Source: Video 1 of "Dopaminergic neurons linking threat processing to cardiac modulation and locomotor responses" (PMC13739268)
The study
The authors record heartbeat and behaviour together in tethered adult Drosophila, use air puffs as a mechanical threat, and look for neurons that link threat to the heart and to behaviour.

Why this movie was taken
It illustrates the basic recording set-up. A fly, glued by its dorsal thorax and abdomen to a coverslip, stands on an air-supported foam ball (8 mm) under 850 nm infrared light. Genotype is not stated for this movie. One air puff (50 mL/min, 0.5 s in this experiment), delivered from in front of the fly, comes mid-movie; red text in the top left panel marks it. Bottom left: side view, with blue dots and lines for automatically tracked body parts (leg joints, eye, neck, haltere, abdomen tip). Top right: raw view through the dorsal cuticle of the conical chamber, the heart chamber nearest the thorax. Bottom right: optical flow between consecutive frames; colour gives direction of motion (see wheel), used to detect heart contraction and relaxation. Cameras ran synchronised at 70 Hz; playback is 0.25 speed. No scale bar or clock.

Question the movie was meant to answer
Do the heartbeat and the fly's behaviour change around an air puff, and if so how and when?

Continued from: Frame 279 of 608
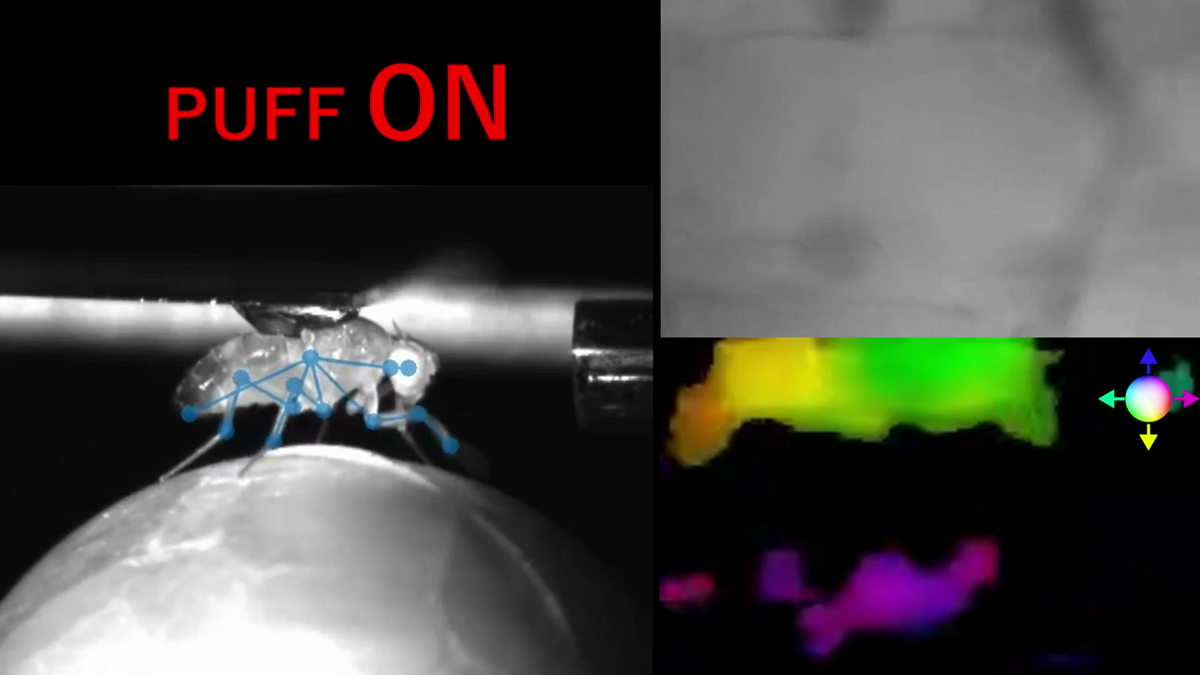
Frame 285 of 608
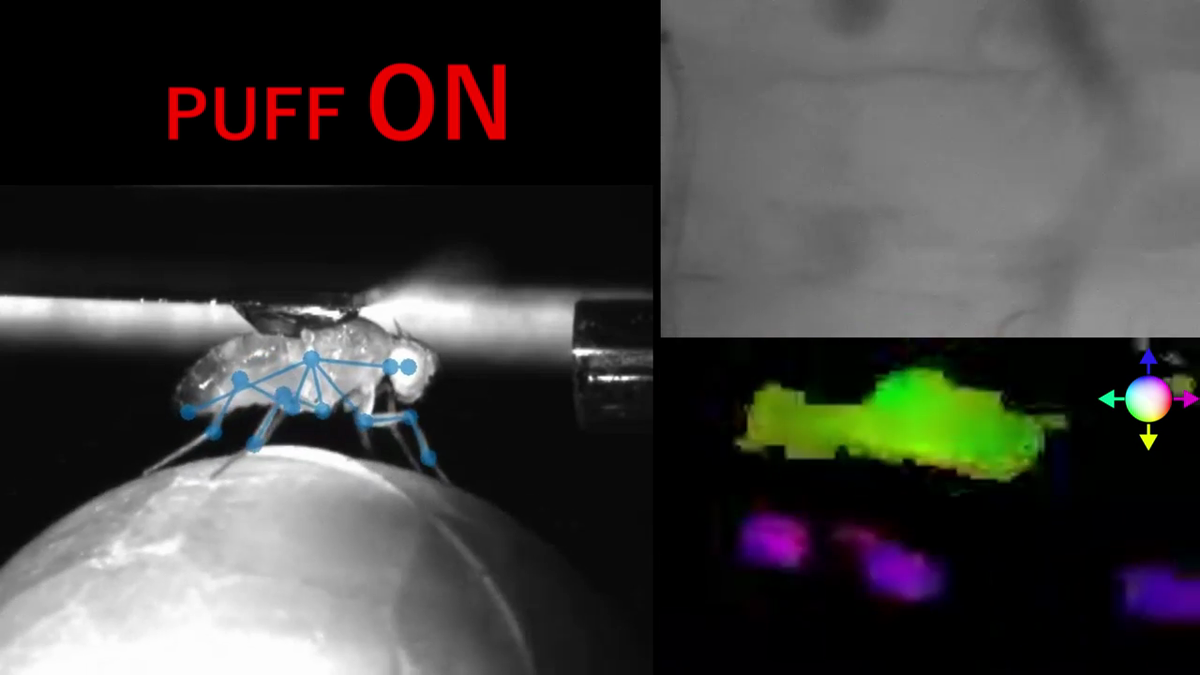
The heart drives its second systole under the puff toward its end, while the fly turns the forward foreleg reach into a backward push. The faint long wall moves steadily inward, and one end of the chamber, which moves strongly inward early on, has stopped by the current frame, with a curved outline, probably its end wall, now in view. The long wall and small patches opposite still converge over a shrinking area, so the cardiomyocytes are probably nearing full shortening. The nearby dark band holds position, which argues against an abdominal shift. The contraction looks much like the previous one, with no sign of arrest; beat-rate change needs the next diastole.

The foreleg lands, then the visible fore, mid and hind legs sweep rearward together as the ball surface rolls toward the abdomen. This is what a stance-phase power stroke does in forward walking, strengthening the stepping interpretation. The frontal air could help roll the ball, however, and no leg has yet swung forward again to complete a cycle.

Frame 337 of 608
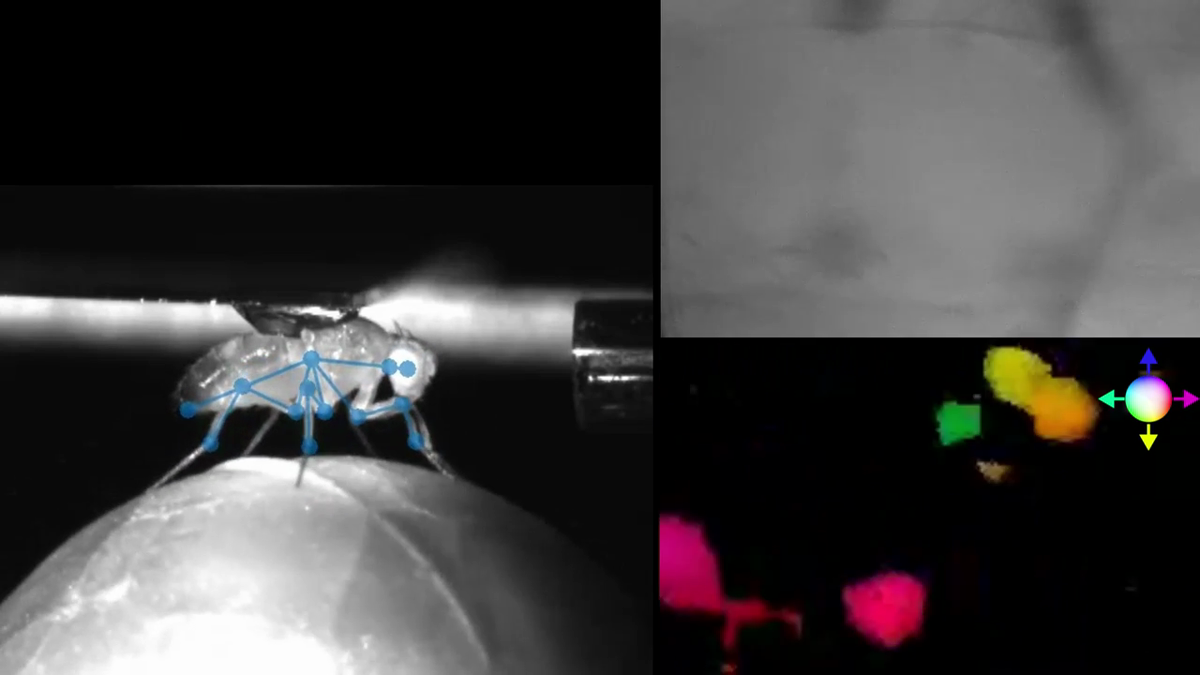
The heart finishes its beat, then rests wide for an abnormally long diastole, the first clear slowing around the puff. The walls move outward quickly, then creep farther out through puff offset for about 0.35 s, without any contraction. Now a few wall patches move again, first beside the dark band and then at the opposite end, so a new systole is beginning. About 58 movie frames, or 0.48 s, separate its onset from the last, more than twice the 0.20 to 0.22 s of the preceding beats. Inhibitory neural or peptidergic input could be holding off the intrinsic pacemaker. The end that moves first has also changed, from the one opposite the band to the one beside it, so the pause may be a heartbeat reversal rather than slowing alone.

The fly interrupts its steps. It pitches the head up, raises the far foreleg against the head and reaches both forelegs forward, which suggests attempted grooming or probing. A mid leg is replanted while the hind legs mostly hold. After the forelegs land, the ball rolls rearward briefly, about half a millimetre, then stops.

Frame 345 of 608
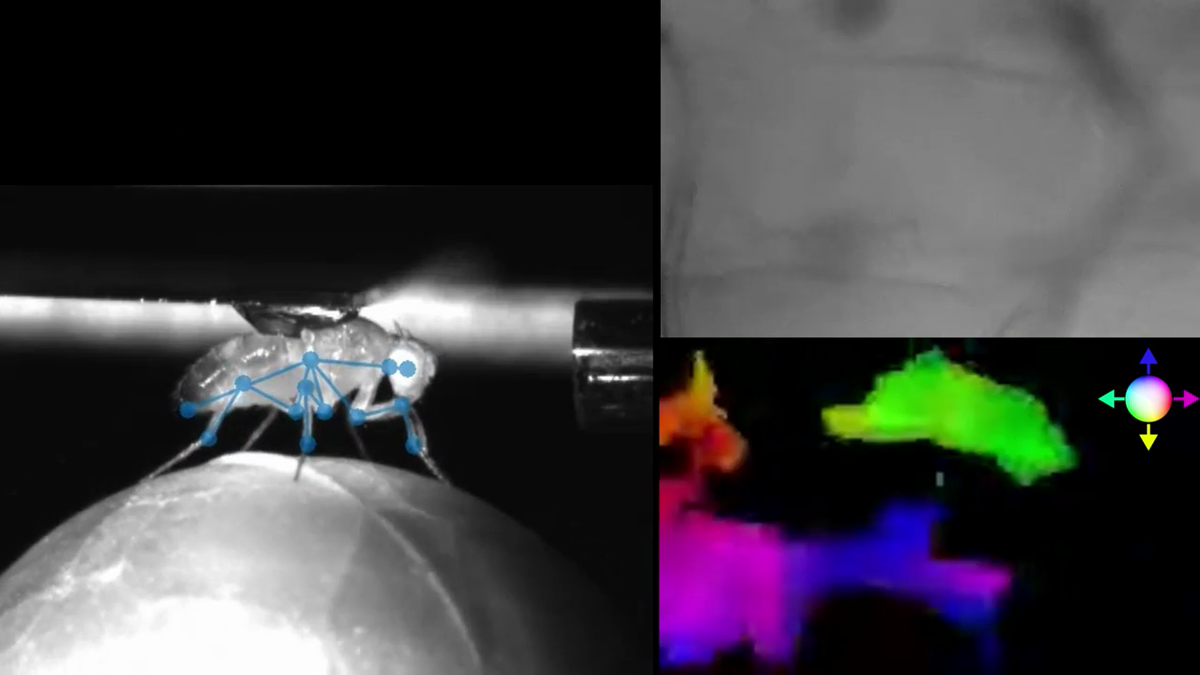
The heart ends its long rest with a clear, coordinated systole, confirming the contraction that was just beginning in the previous note. Both side walls move toward each other over broad areas. By the current frame their faint outlines lie well inward, and the curved wall at one end is coming into view. The nearby dark spot holds its place, so this is cardiac shortening, not an abdominal shift.

The long wall started from one of its outermost positions and is making its largest stroke so far, about a fifth larger than at baseline. A longer filling time would do this, and it shows that contractility was preserved while the pacemaker was held back, perhaps by neural input. The squeeze also has a different order: motion starts beside the dark band and reaches the curved-wall end roughly 30 ms later, opposite to the beats just before the puff. The heart has therefore probably reversed its direction of contraction across the pause, as Drosophila hearts can.

The fly keeps its legs planted with no step, so the beat resumes without visible locomotion.

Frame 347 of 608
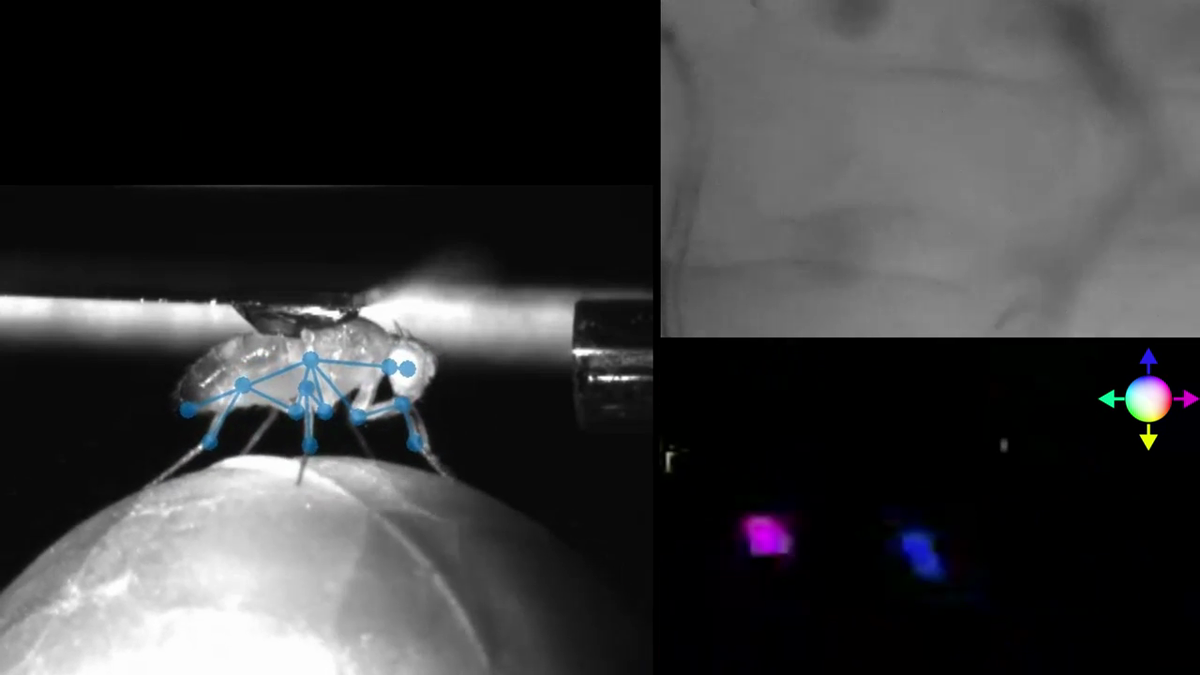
The heart reaches the end of its first systole after the long rest, and the contraction stops abruptly. The long wall and its end wall have gone almost still. Only two small patches on the opposite side keep moving inward, so this side finishes slightly later. In the raw view the long wall, the opposite wall and the curved end wall all lie a little farther inward than before, while the dark band stays nearly in place. This stillness therefore belongs to a narrowed chamber, with cardiomyocytes probably near full shortening, and not to another wide diastolic pause.

At 8.3 ms per movie frame, the stop took about 17 ms. This systole lasted about 0.1 s from its first motion, against roughly 0.08 s at baseline. Contraction was therefore slightly prolonged, with a larger stroke to make, but almost all of the added 0.28 s between beats was diastole. Relaxation has not visibly begun.

The legs hold their stance.

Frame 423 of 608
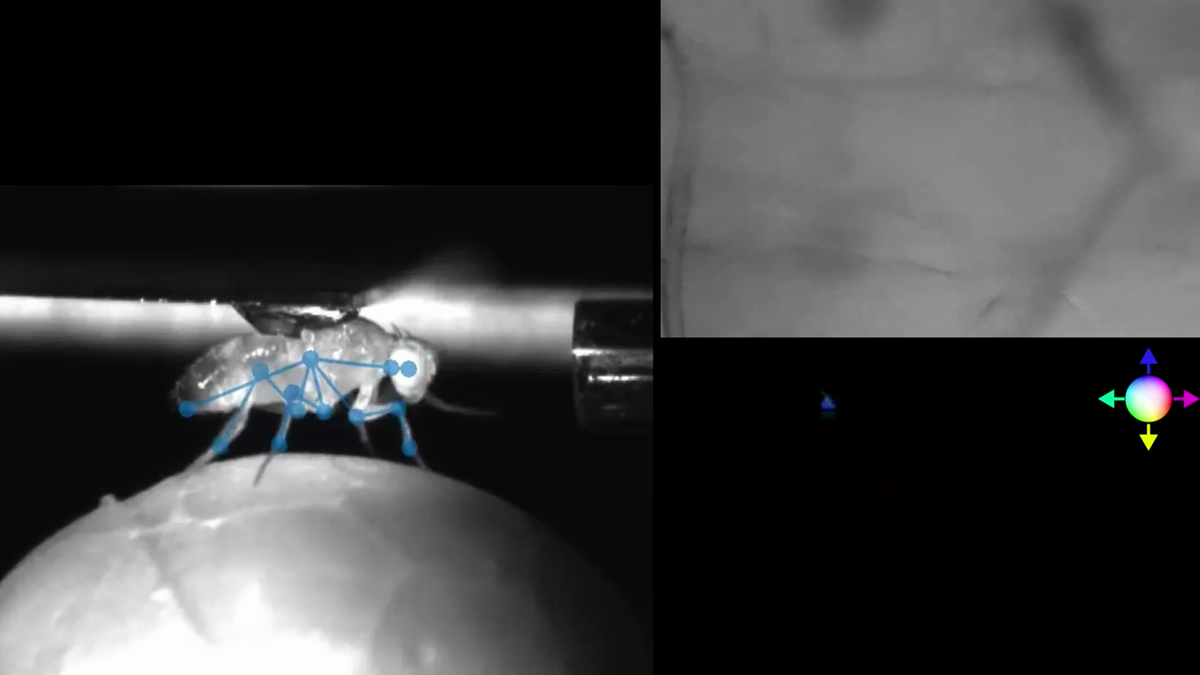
The fly starts walking as the resumed heart makes its second contraction. The legs stay planted for the first quarter of a second, then step through repeated cycles: hind, mid and fore legs swing forward in turn and push back, and a foreleg now reaches out in the air. The ball rolls continuously toward the abdomen, by about 2.5 mm so far. With the puff off for 0.6 s at the start, this is walking driven by ventral nerve cord circuits rather than air pushing the ball.

The heart contracts twice here and has just relaxed again, so it is now in early diastole. These contractions start about 38 and 31 movie frames after the ones before them, or 0.32 and 0.26 s, slower than before the puff but without another half-second rest. Motion again starts beside the dark band and passes to the curved-wall end.

The chamber also no longer opens fully. Both walls rest farther inward, and the resting width is about a fifth smaller than before, while nearby dark landmarks hold nearly still. Reduced filling, greater muscle tone or abdominal pressure could do this. The narrowing appears before the first step.

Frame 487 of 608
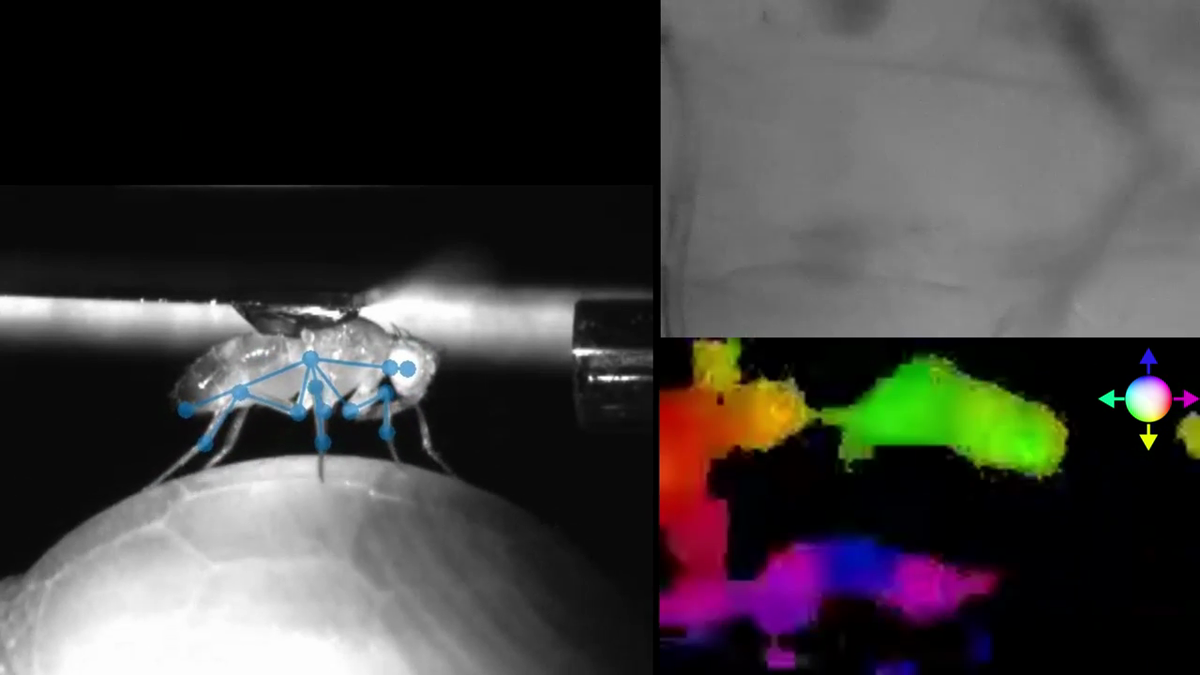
The fly keeps walking and then stops, while the heart beats at slow, uneven intervals. The raised foreleg is replanted, and fore, mid and hind legs swing through further cycles as the ball rolls rearward, with a short hesitation midway. By about 0.13 s before the current frame the legs are planted and the ball no longer rolls. The bout lasted about 0.8 s and covered roughly 4.5 mm, so the walking is sustained but short.

The heart makes one full beat, rests, and now converges in a new systole from both sides and one end. The chamber lies wider than at the previous end-systole, so this contraction has only just begun. The two contractions start about 35 and 44 movie frames after their predecessors, or 0.29 and 0.37 s. Recovery toward the 0.2 s seen just before the puff is therefore incomplete, perhaps because neural or peptidergic modulation persists. Both beats start beside the dark band, and the chamber still rests narrower than before the puff.

The longest of these cardiac rests spans the end of the walk, but one coincidence cannot show coupling.

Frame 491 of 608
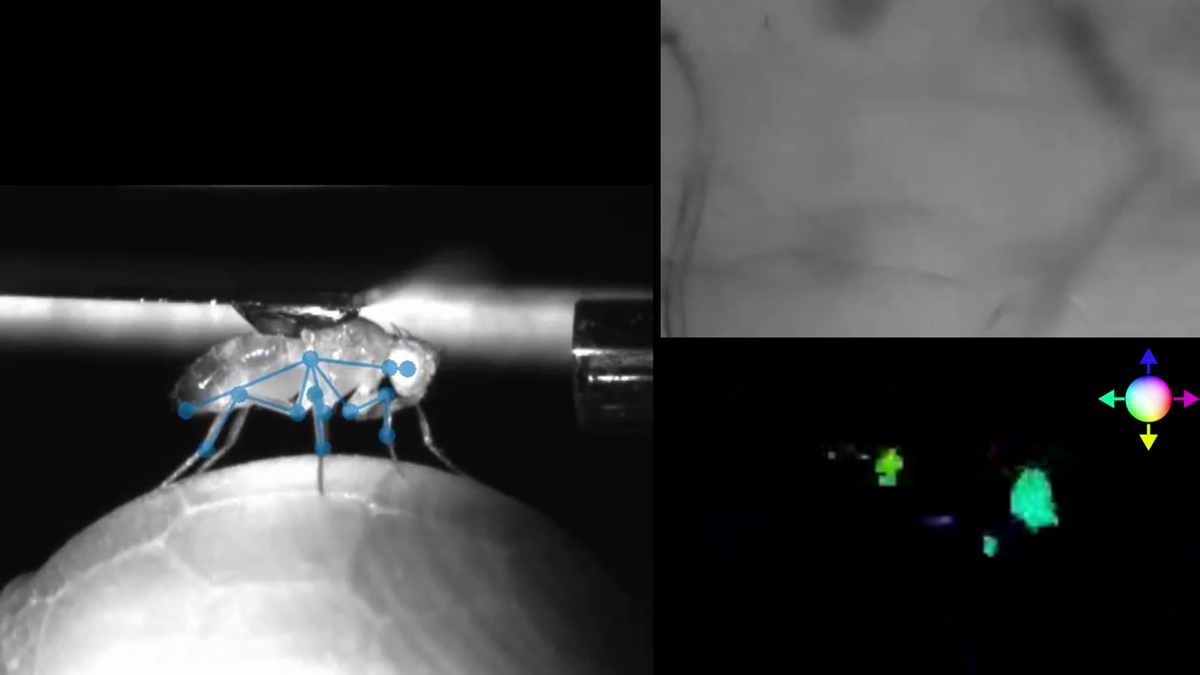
The heart drives its new systole almost to completion, in about 30 ms. Both side walls and the curved-wall end converge first. Their motion then shrinks, and the last clearly moving region lies inside the chamber near the dark band, shifting along the heart toward the curved-wall end. The side walls and curved end wall now lie farther inward while the dark band nearly holds position, so this stillness belongs to a narrowed chamber with its cardiomyocytes probably near full shortening.

This last patch does not show that contraction travels toward the band. The beat began beside the band just before this interval, and the other end reached half its stroke about 30 ms later, so the late patch is probably tissue shortening along the axis or being pulled. The squeeze is quick, but its stroke is about a fifth smaller than before the puff because it started from a narrower chamber. The lasting change therefore includes filling as well as timing.

The legs stay planted and the ball only rocks, so the fly is standing again.

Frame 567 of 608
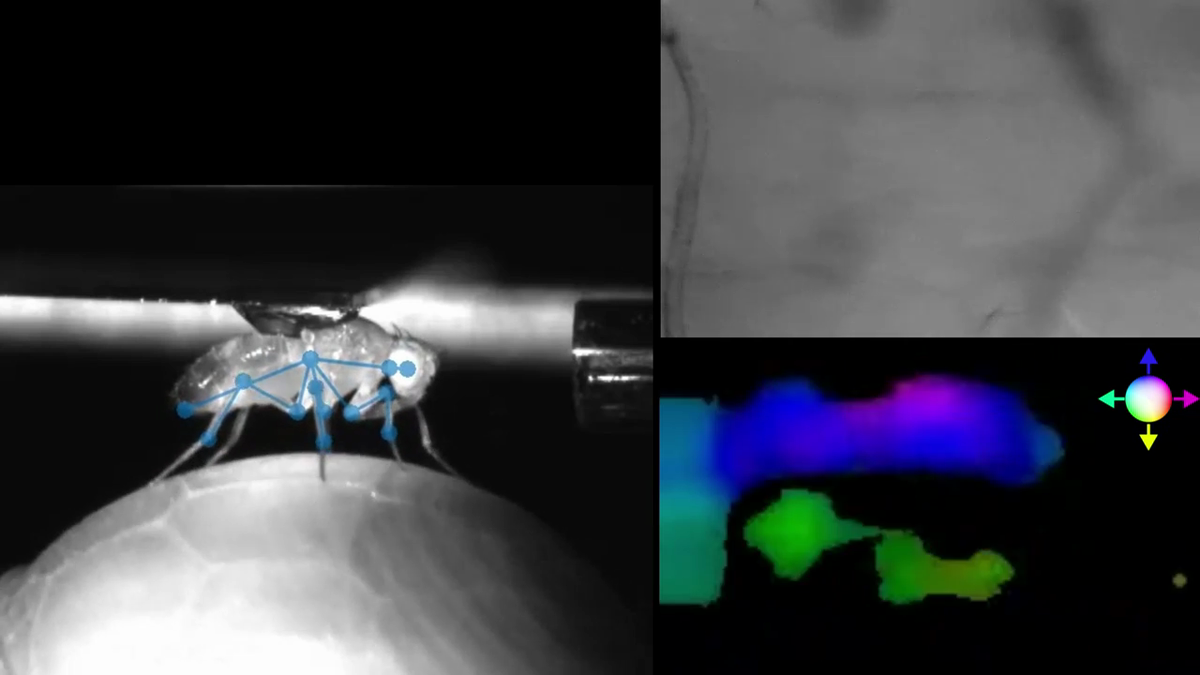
The heart keeps a slower rhythm than just before the puff while the fly stands still. After the last systole the chamber refills, stays wide and nearly still for about 0.15 s, then contracts again, relaxes, rests and contracts once more. Now both long walls and the curved-wall end are moving outward from a narrowed state, as in early diastole.

The end-systoles lie about 38 and 32 movie frames apart, or 0.32 and 0.27 s. This is slower than the 0.20 s rhythm of the last second before the puff, but close to the 0.27 s of the first beats recorded. Both contractions start beside the dark band and reach the curved-wall end roughly 20 to 30 ms later, again as in those first beats. The heart may therefore be running in the same slow mode, with the opposite direction from the fast one, rather than being held below a single baseline. The chamber does rest narrower than in either earlier period.

The legs stay planted and the ball only rocks, so neither the slower rhythm nor the narrowing needs ongoing stepping.

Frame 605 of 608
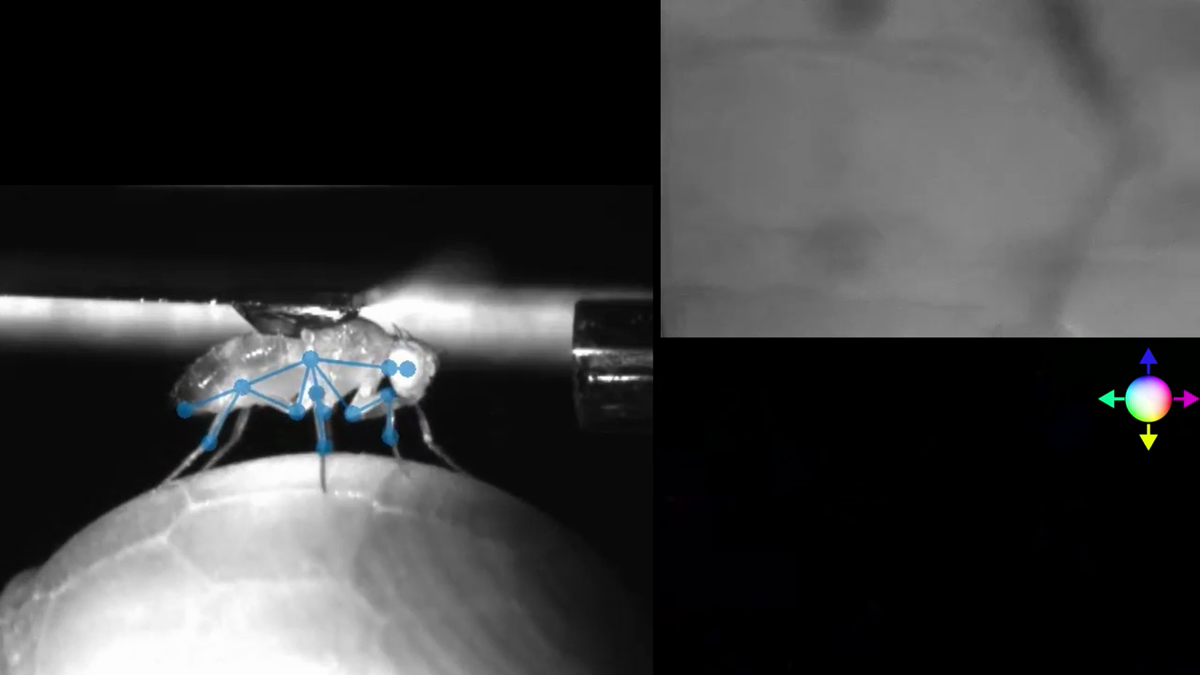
The heart completes one more beat while the fly stands still, and this beat resembles those before the puff. The chamber first opens wider than in any diastole since walking began, restoring about half of its lost width. Then its long wall and one end move inward with patches opposite moving toward them, and the curved end wall comes into view at end-systole. This time the wall opposite the dark band leads slightly and the last motion lies beside the band, so contraction probably now passes toward the band, reversed from the slow beats. The walls then move apart, and the long wall now rests far out again, as in a filling diastole.

The two relaxations lie roughly 32 movie frames apart, or 0.27 s, so the interval has not yet returned to 0.20 s. A single beat cannot show that the fast mode is restored.

The legs stay planted. Across the movie, the puff preceded a leg startle and first steps, then a long cardiac pause with a probable reversal, and then a walking bout in a slower heartbeat. With one trial, a causal link or shared neural pathway remains a guess.

